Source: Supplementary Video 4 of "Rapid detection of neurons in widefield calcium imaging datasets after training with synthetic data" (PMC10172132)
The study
The authors develop DeepWonder, neural networks trained on simulated widefield calcium recordings, intended to separate neuronal signals from scattered and out-of-focus background and then segment neurons. They test it on recordings from several microscopes.

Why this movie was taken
It applies the method to a macroscope built from camera lenses, which trades fine sampling for a large field. It shows mouse brain through a cranial window; mice were kept awake during imaging. The calcium indicator is GCaMP6f (brighter when calcium rises), in most cortical experiments in layer 2/3 neurons of Rasgrf2-2A-dCre x Ai148 mice; the exact animal for this movie is not stated. Left: drawing of the macroscope (Ex beam, excitation beam). Middle: raw recording, greyscale. Right: DeepWonder output for the recording, greyscale; it is computed, not a second camera channel. Field 1.6 x 1.6 mm, 3.6 µm per pixel, scale bar 200 µm. The printed clock runs from 0 to 99 s; the stated typical acquisition rate is 10 Hz.

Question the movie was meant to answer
How does the processed output compare with the raw macroscope recording, in space and over time?

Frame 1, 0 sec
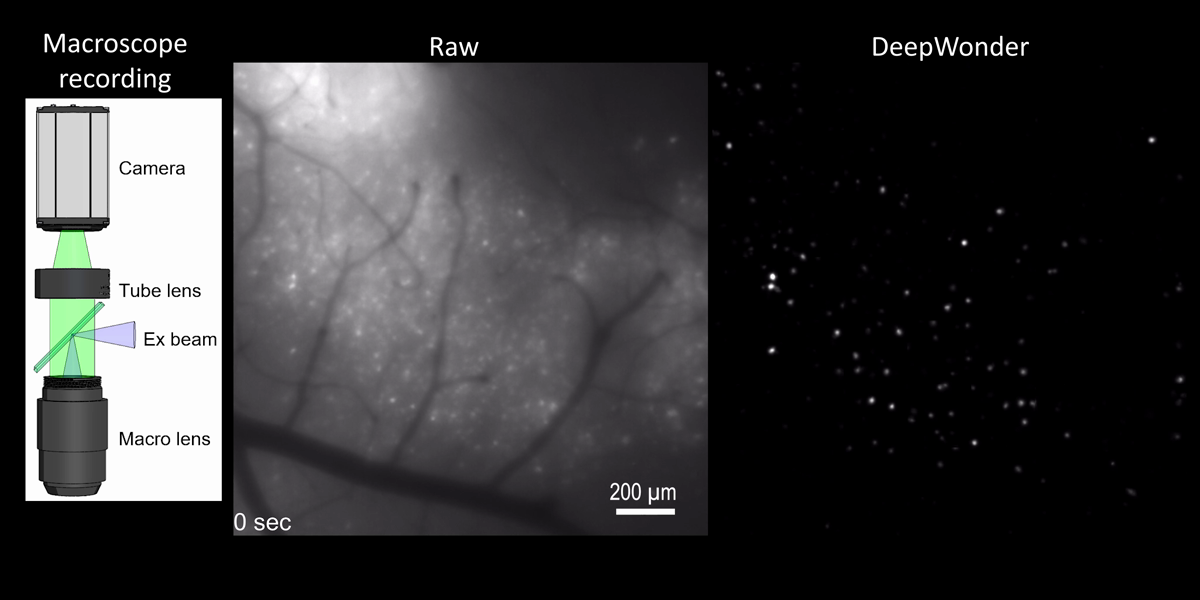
Neurons in the cortex of an awake mouse are seen here through a cranial window, probably layer 2/3 cells, although the exact animal is not stated. When such a neuron fires, calcium enters through voltage-gated channels and binds GCaMP6f, which brightens quickly and fades over several hundred milliseconds, so each flash is a slowed trace of spiking. At 3.6 µm per pixel a cell body covers only a few pixels, and its light mixes with scattered fluorescence from neuropil (dendrites and axons) and from out-of-focus cells.

Blood vessels lie over this tissue, dark because haemoglobin absorbs both excitation and emitted light. A large surface vessel sends branches across the field, and several end abruptly, probably where they dive into the cortex.

At 0 s, small bright somata dot the tissue between the branches, including a close pair near one branch, within a diffuse glow. The output keeps scattered spots, that pair among the brightest, and drops vessels and haze. The broad bright patch far from the large vessel could reflect neuropil activity, stronger expression or uneven illumination. One frame cannot separate firing from high resting fluorescence; the coming frames test whether cells flicker independently and whether the output follows them.

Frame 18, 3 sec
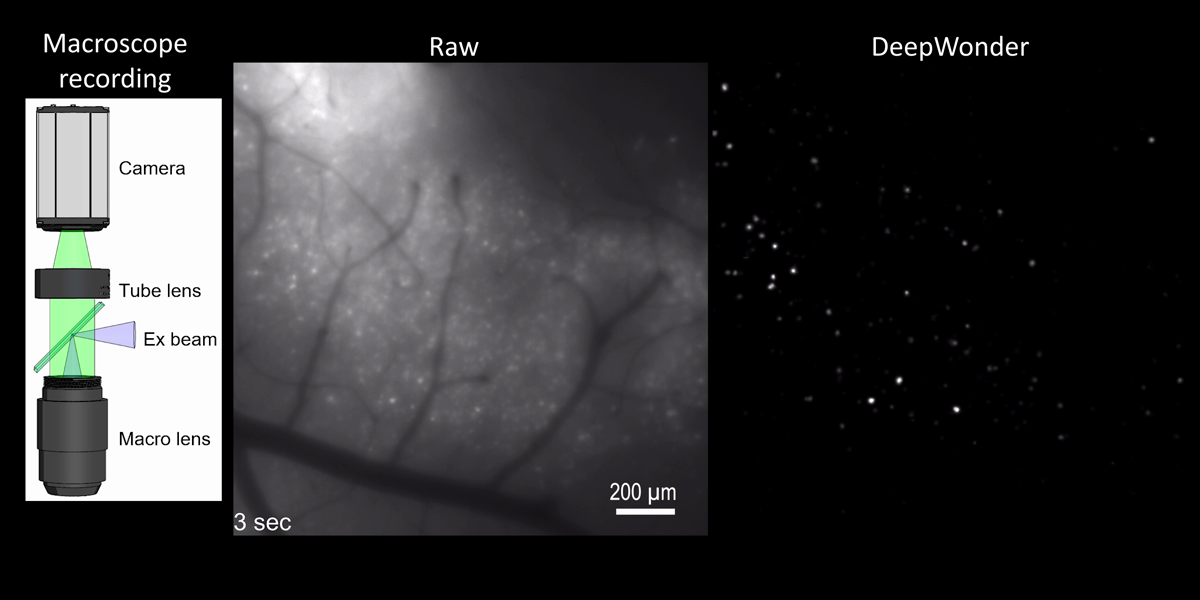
The neurons pass from dense to sparser firing on separate schedules: about 65 cells are bright in the output near 1 s but only about 40 by 3 s, and neighbours fade at different moments, so many bright spots reflect changing calcium rather than fixed resting fluorescence. The close pair near the vessel branch stays bright for at least 2 s before dimming, one member later than the other. Repeated spiking probably kept their calcium up, though slow clearance could add to it, since even briefly active cells take a second or more to fade. A cell roughly 200 µm below the pair loses its signal within the first second. Late in the interval three cells low in the field stand out, two between 2 and 3 s and the third only near 3 s.

The output follows these changes in the raw recording, including the pair's decline and the late trio. The diffuse glow dims at the same time, by about 5–8% over most of the tissue and about 13% in low cortex beyond the right-hand vessel, so part of it probably comes from active neuropil and out-of-focus cells. The broad bright patch keeps its edge, which favours uneven expression or illumination for its steady part.

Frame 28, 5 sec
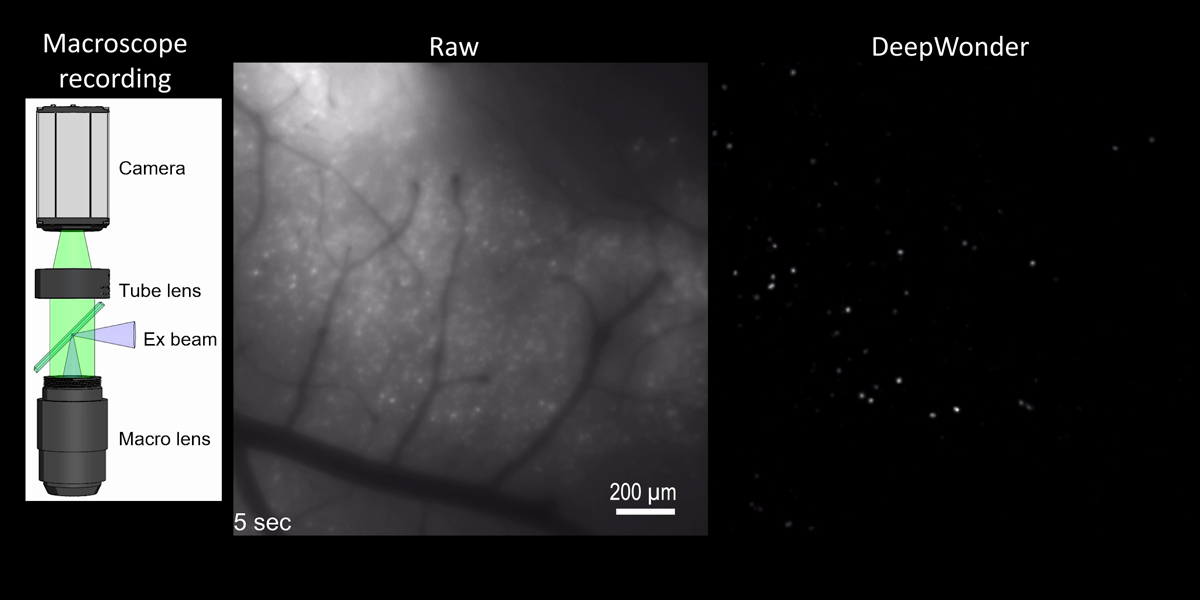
Activity keeps thinning, to about 25 active cells by 5 s, as some neurons start new calcium transients while more clear theirs. One soma in the cluster at the field's edge, left of the small vessel branches, shows a build-up: it is faint just after 3 s, climbs over nearly a second to a peak at about 4 s, then falls to half in the output by 5 s and more slowly in the raw recording. A rise this gradual suggests several spikes adding calcium through voltage-gated channels rather than one spike, followed by slower removal and unbinding from GCaMP6f.

The trio low in the field no longer matches. One cell dims early and a second weakens more slowly, while the third stays bright, probably because it keeps firing. Near them, a few other cells brighten from about 4 s, so neighbours need not share a schedule.

The output shows the edge cell's rise and decline as the raw recording does. It still omits the vessels and the broad glow, which drifts down by a few percent more as firing thins.

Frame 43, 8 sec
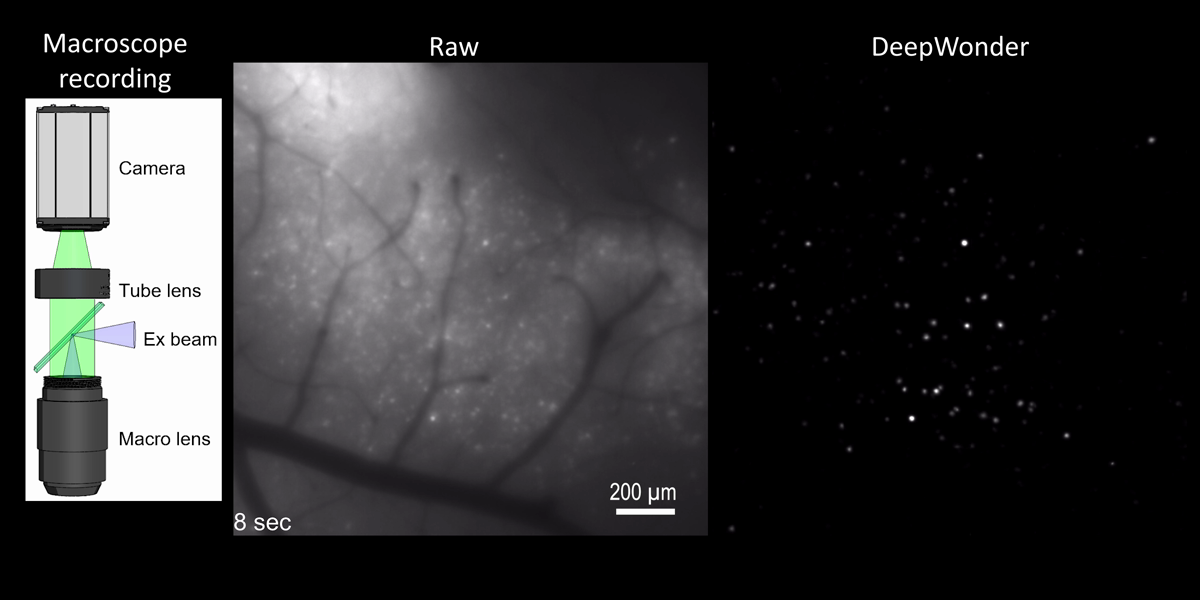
Neurons between the left-hand and right-hand long vessels have just been recruited almost together, in contrast to the one-by-one flicker before. After a lull just before 6 s, when only about 20 cells are bright, some 30 begin within about 0.6 s of each other, far more than in the preceding seconds. They include a row between the two long vessel branches and a group around the side branch below. The left cortex and the broad patch hardly join, so this is a regional event. Shared synaptic input or a change in arousal or movement could recruit the cells; no behaviour is shown. A focus shift would not pick out one region or give its cells different later time courses.

Much of the row fades by 8 s, and the last of the earlier trio also dims. Two cells, one beside the upper central branch and one at the base of the side branch, keep climbing in the raw recording until nearly 8 s, so they probably keep spiking. By 8 s, others between the central and right-hand vessels have brightened.

The weaker row members are hard to see by eye in the raw recording, but against their local background they rise there in the same frames, so the output is not inventing them.

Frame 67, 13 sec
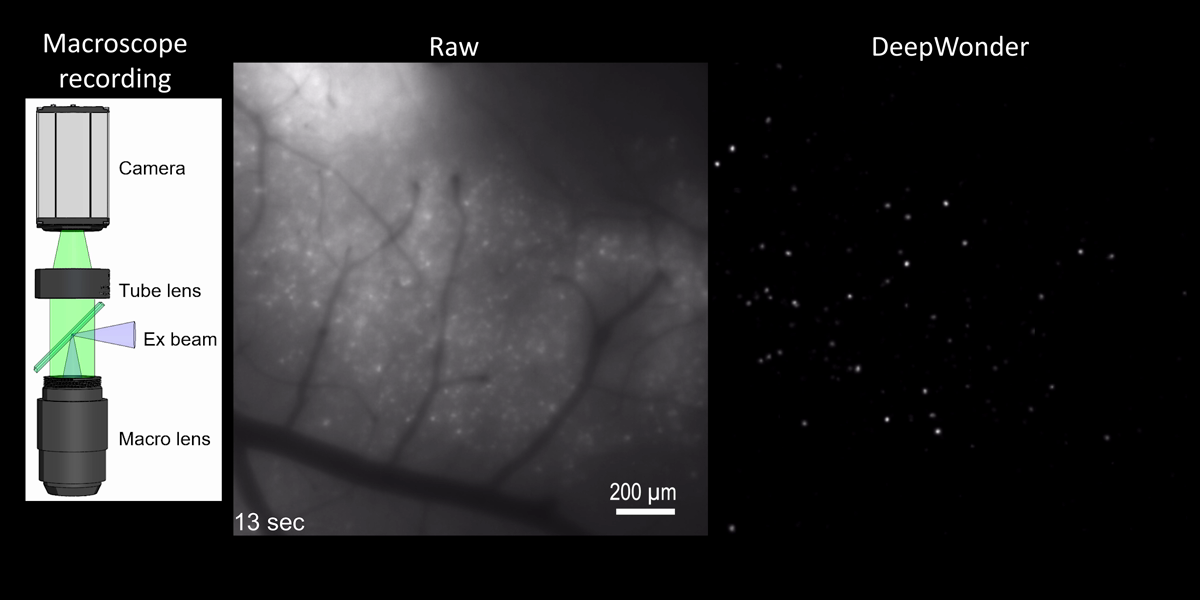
Central activity first grows and then collapses, while neurons further out join it. Between the central and right-hand vessels more cells are active at 9–10 s than at 8 s, and their number falls to less than half by 13 s. By 10 s GCaMP6f has also brightened in the cluster left of the left-hand long vessel branch, in a few cells at that edge of the field, and beside the right-hand vessel. One soma left of that long branch rises by 9 s, peaks near 10 s and has almost faded by 13 s, probably a spike train followed by calcium clearance.

Other cells stay bright longer. A neuron beside the tip of the central branch climbs from 9 s, peaks near 11 s and is still bright past 12 s, and two cells at the left edge hold on to about 13 s. The whole field goes from nearly 60 active cells at 10 s to about 30 at 13 s, when a few below the side branch are active. This staggered turnover may reflect changing shared input, though chance could produce it too.

The raw recording shows the clearest of these cells following the same rise and fall as the output.

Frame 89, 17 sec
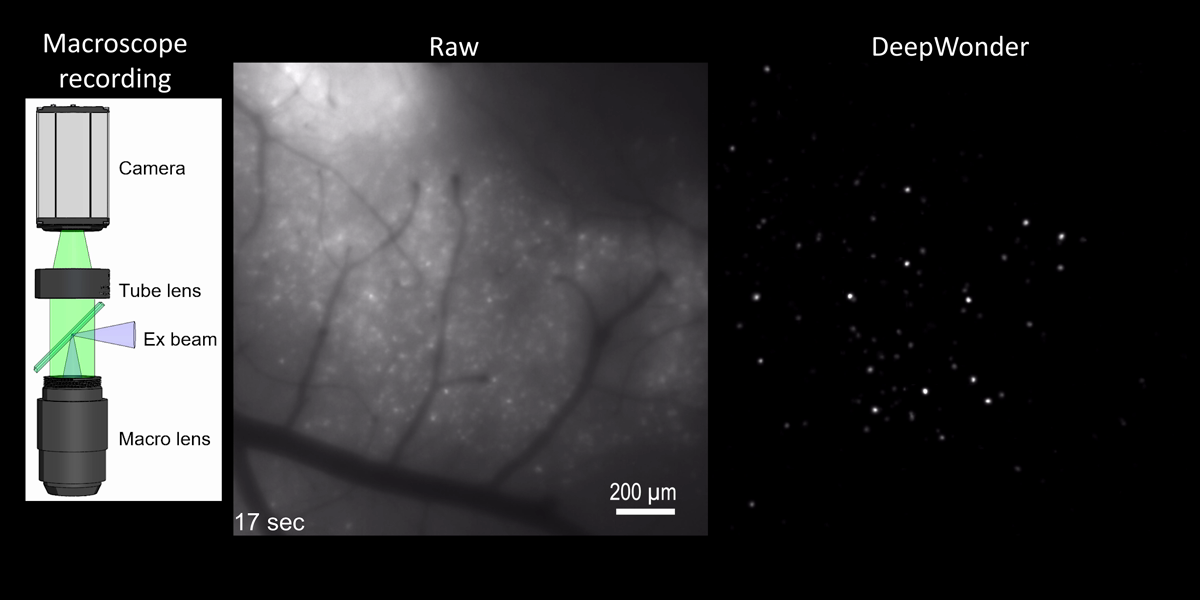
Neurons fire sparsely, with a few prolonged responses, and then a modest group of newcomers joins on the right. The clearest long response is in a cell just right of the left-hand long vessel branch: its GCaMP6f signal climbs for about 3 s, from near 13 to 16 s, and is still bright at 17 s. Slow clearance cannot make a signal keep climbing, so this neuron probably goes on firing. A neighbour toward the central branch is already bright at 13 s and weakens slowly after 15 s, while one left-edge cell clears by 14 s.

Around 16 s, modest activity gathers near the side branch. By 17 s, cells between the central and right-hand vessels and near the right-hand vessel's upper end have brightened, most within the last second. The field rises only from about 30 to about 40 active cells, and the left cortex and broad patch hardly take part. Local input could recruit such a group, but unrelated firing could coincide this closely by chance, so it is weaker evidence for shared drive than the abrupt recruitment at 6 s.

The raw recording shows the sustained cell and some late risers, including one right of the central branch, supporting real calcium increases there.

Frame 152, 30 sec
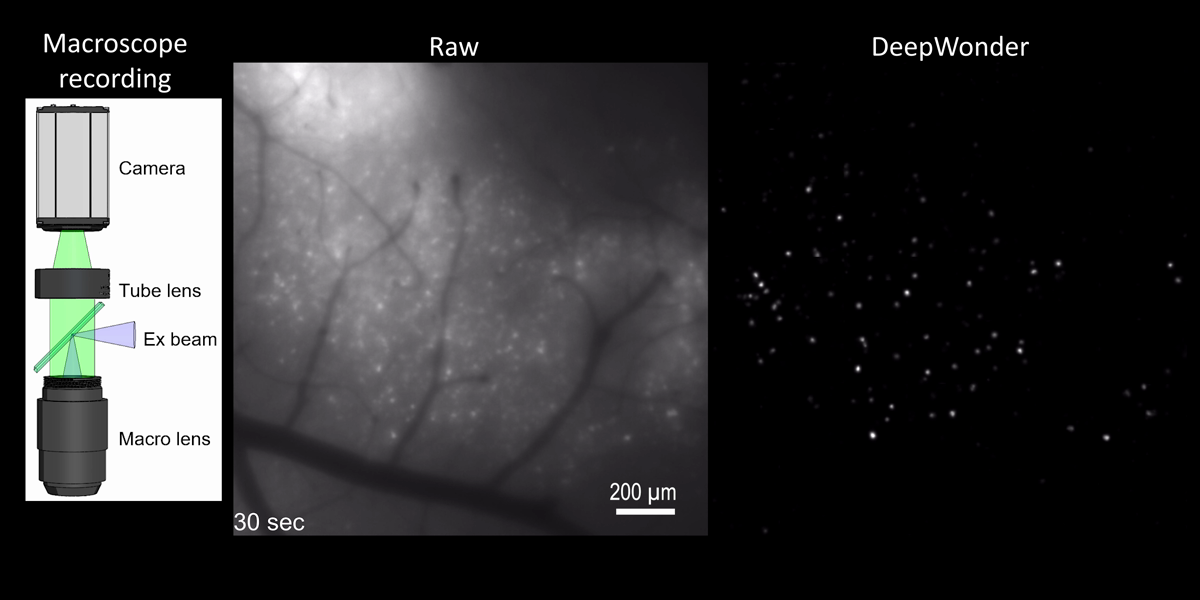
Neurons take turns firing until, near 25 s, many are recruited together: about 35 cells begin within 0.6 s, including seven beyond the right-hand vessel, where almost none had been active a second earlier. Shared input or a change in the animal's state could do this, but neither is measured. The diffuse glow brightens with them, by 5–7% over most of the tissue and up to 14% beyond the right-hand vessel, probably from neuropil and out-of-focus cells that the output leaves out.

Before this, the sustained cell right of the left-hand long vessel weakens between 19 and 21 s, while another, by that vessel's upper end, is strong at 19–21 s and faint by 25 s. Above it, a neuron beside a small vessel goes from faint at 24 s to bright at 25–28 s, then partly fades.

A close pair left of the central vessel joins at 25 s and dims over 27–29 s, and a neighbour brightens only near 29 s, so even adjacent cells are not locked together. By 30 s GCaMP6f is bright in a compact left-edge group and in a few cells beyond the right-hand vessel. The clearest rises and fades appear in both raw and output, and the vessels keep their place, arguing against movement as the cause.

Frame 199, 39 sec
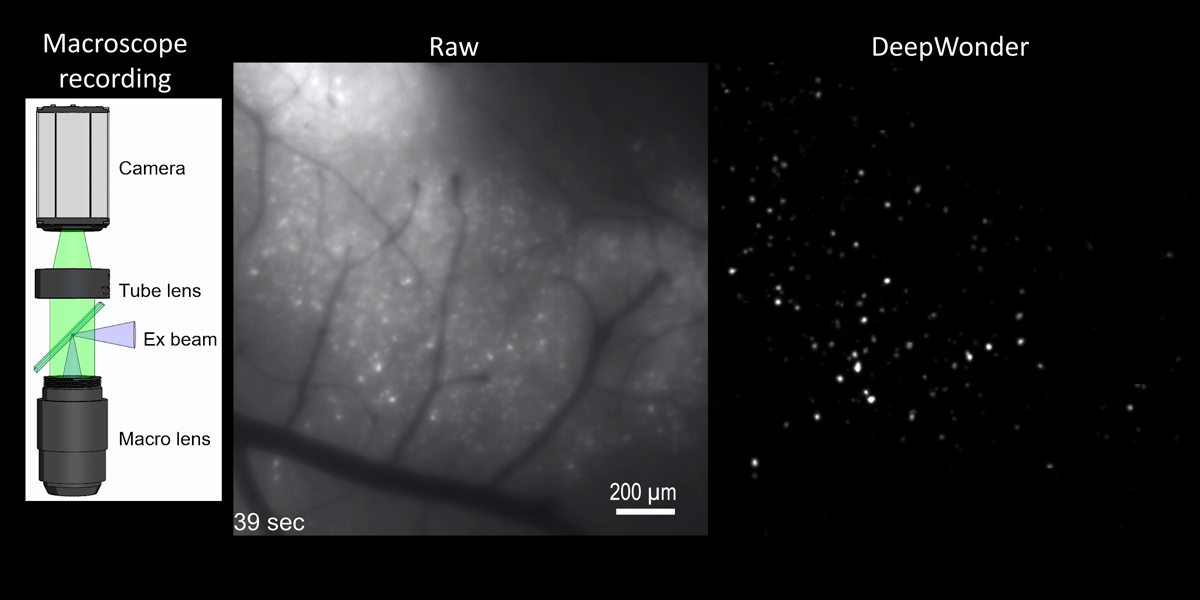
Neurons move from scattered firing into the start of a much broader active period, which grows from about 45 to 70 active cells over the last two seconds. The compact left-edge group and several cells beyond the right-hand vessel lose GCaMP6f brightness by 31–33 s. Beside the small upper-left vessel, two neighbouring cells are bright from about 34 s, one fading after 37 s and the other near 39 s. Just right of the lower central vessel, one cell climbs from 34 s and stays intense to 37 s, probably firing repeatedly.

Activity also builds locally. Low between the left-hand and central branches, a few cells brighten at 36 s, one becomes intense by 38 s and more join at 39 s, as cells farther up, to the left, and right of the central vessel light up within the last second or so. Few cells beyond the right-hand vessel join yet, so any shared drive may be uneven; local recurrent excitation might contribute, but is untested. A neuron at the small looped vessel is bright at 33 s, faint at 36 s and bright again by 39 s, so the same cell can join successive active periods.

The clearest changes appear in both raw and output; smaller members are easier to see in the output.

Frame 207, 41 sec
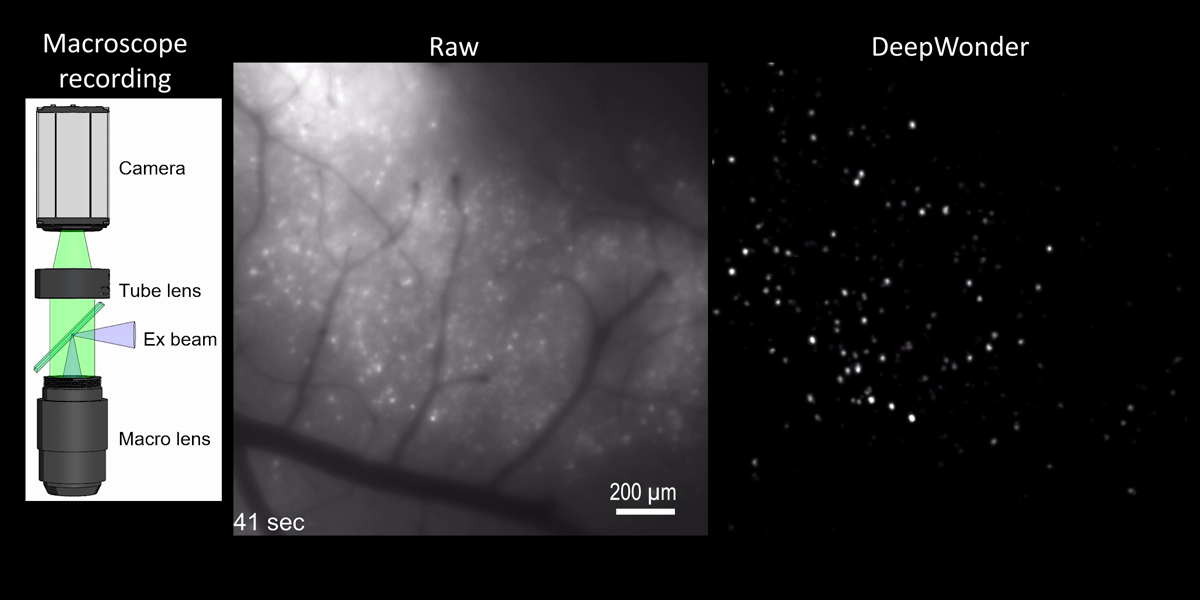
The widespread activity that began near 39 s is still growing, from about 70 to nearly 100 active cells, even as its members change. In the low cluster between the left-hand and central branches, one neuron loses about half its GCaMP6f signal over 2 s, as expected once firing slows and calcium is cleared, while the most intense one dims only slightly. Beside the lower central branch, another cell brightens by 40 s and is still strong at 41 s, so it probably keeps spiking.

Neurons farther up join late: one at the margin of the broad bright patch emerges around 40 s and strengthens, and a close pair above the central branches stands out by 41 s. Staggered shared input or local excitation could explain this, but these few cells do not establish a travelling wave. The diffuse glow climbs with them in every region, most sharply in the left cortex, so unresolved neuropil or deeper cells are probably active too.

The late risers appear in both raw and output. The neuron at the small looped vessel dims strongly in the output but remains clear in the raw recording, so some of its light there is probably resting fluorescence or slowly clearing calcium rather than ongoing firing.

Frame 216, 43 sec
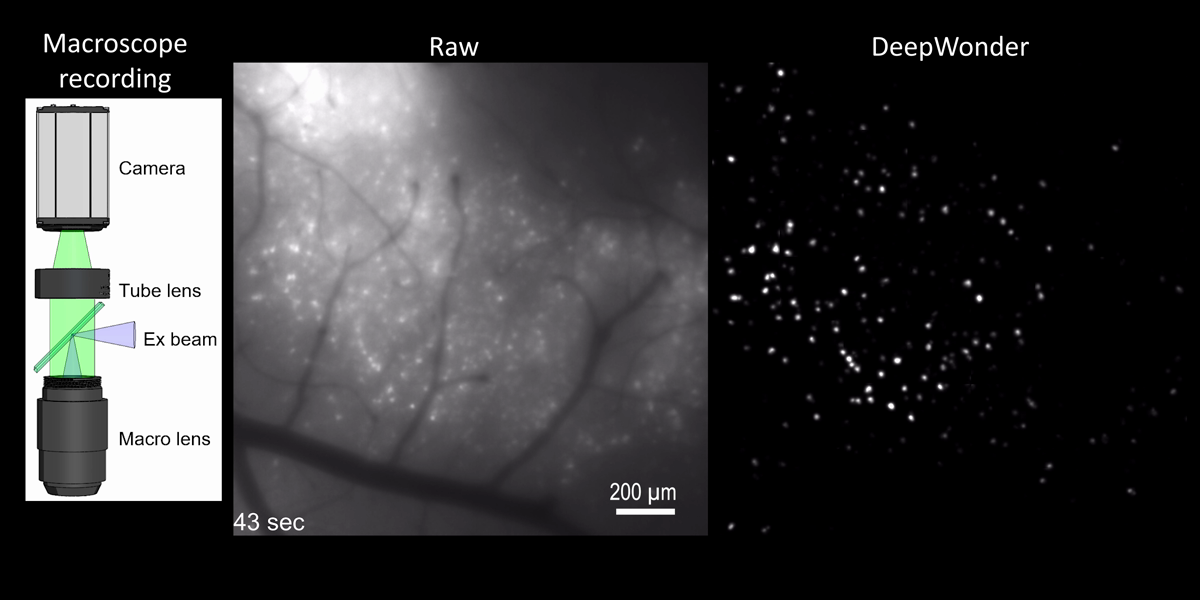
The widespread activity keeps climbing, to about 120 active cells, and the left cortex takes the largest share for its size, with roughly a quarter or more of its detected cells active. Left of the left-hand long vessel's upper part, GCaMP6f brightens in several clustered cells from late in second 41, and they strengthen through 43 s, a build-up that suggests accumulating spikes rather than one spike each. Between the left-hand and central branches, a curved row of cells also brightens.

Meanwhile the late joiners drop out: the close pair above the central branches and the cell at the bright patch's margin both weaken, consistent with slowed firing and calcium clearance. Beyond the right-hand vessel only about nine faint cells are active, but that is several times more than before the burst, so recruitment reaches that cortex too.

The raw recording supports both the left cluster and the curved row. Its diffuse glow is now 14–25% above its quiet level throughout the tissue, highest around the left cluster, and brighter even over the large vessel. A change this broad probably carries calcium signals from neuropil and out-of-focus cells, spread by scattering; the output excludes that light.

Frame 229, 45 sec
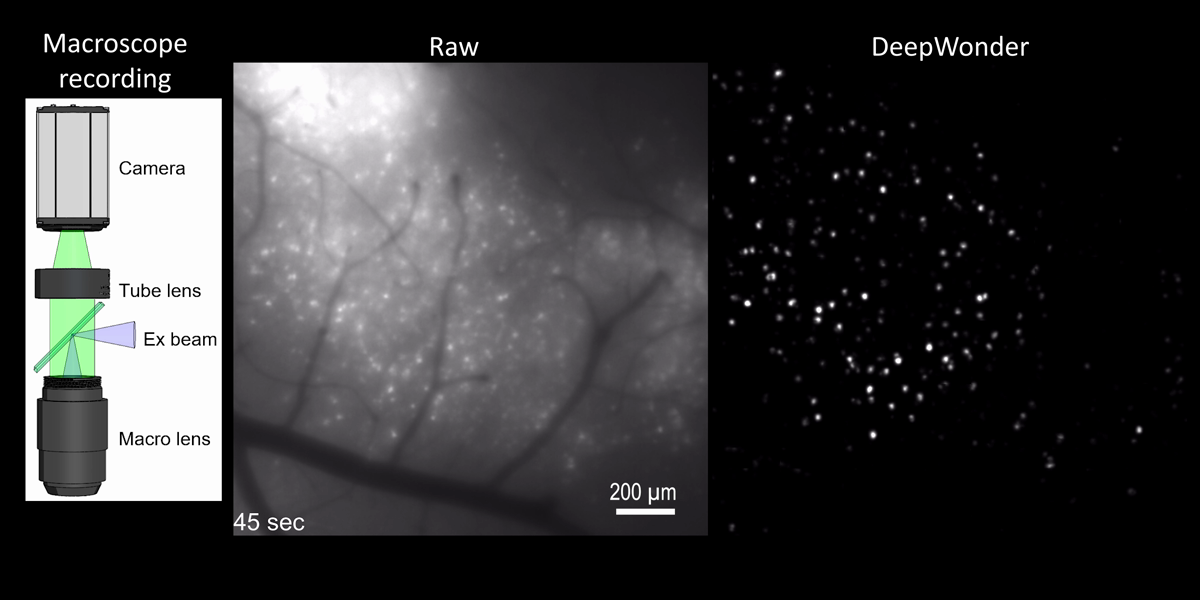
The burst reaches its peak by changing its members: about 160 cells are active near 44.4 s, yet the curved row and part of the left cluster that led at 43 s lose GCaMP6f brightness over about a second, as expected when firing slows and calcium is cleared, while other neurons take over. A tight group just right of the left-hand long vessel strengthens through 44 s and is strong by 45 s. Cells right of the central vessel's upper end start late in second 43 and stay bright. Right of the central vessel, a few cells are bright throughout, probably still spiking.

One neuron beyond the right-hand vessel brightens near 44 s and holds. Few cells are detected there and most are dim, but about 15% of them are active, a fraction like that between the central and right-hand vessels, so the burst is not confined to the left and centre. Overlapping relays of active cells fit local excitation or changing input shared across the field, but neither is tested.

The new group and upper cells also stand out in the raw recording. The diffuse glow stays 15–20% raised in nearly every region, and in the broad patch it is still climbing, although saturation there hides the full size of the change.

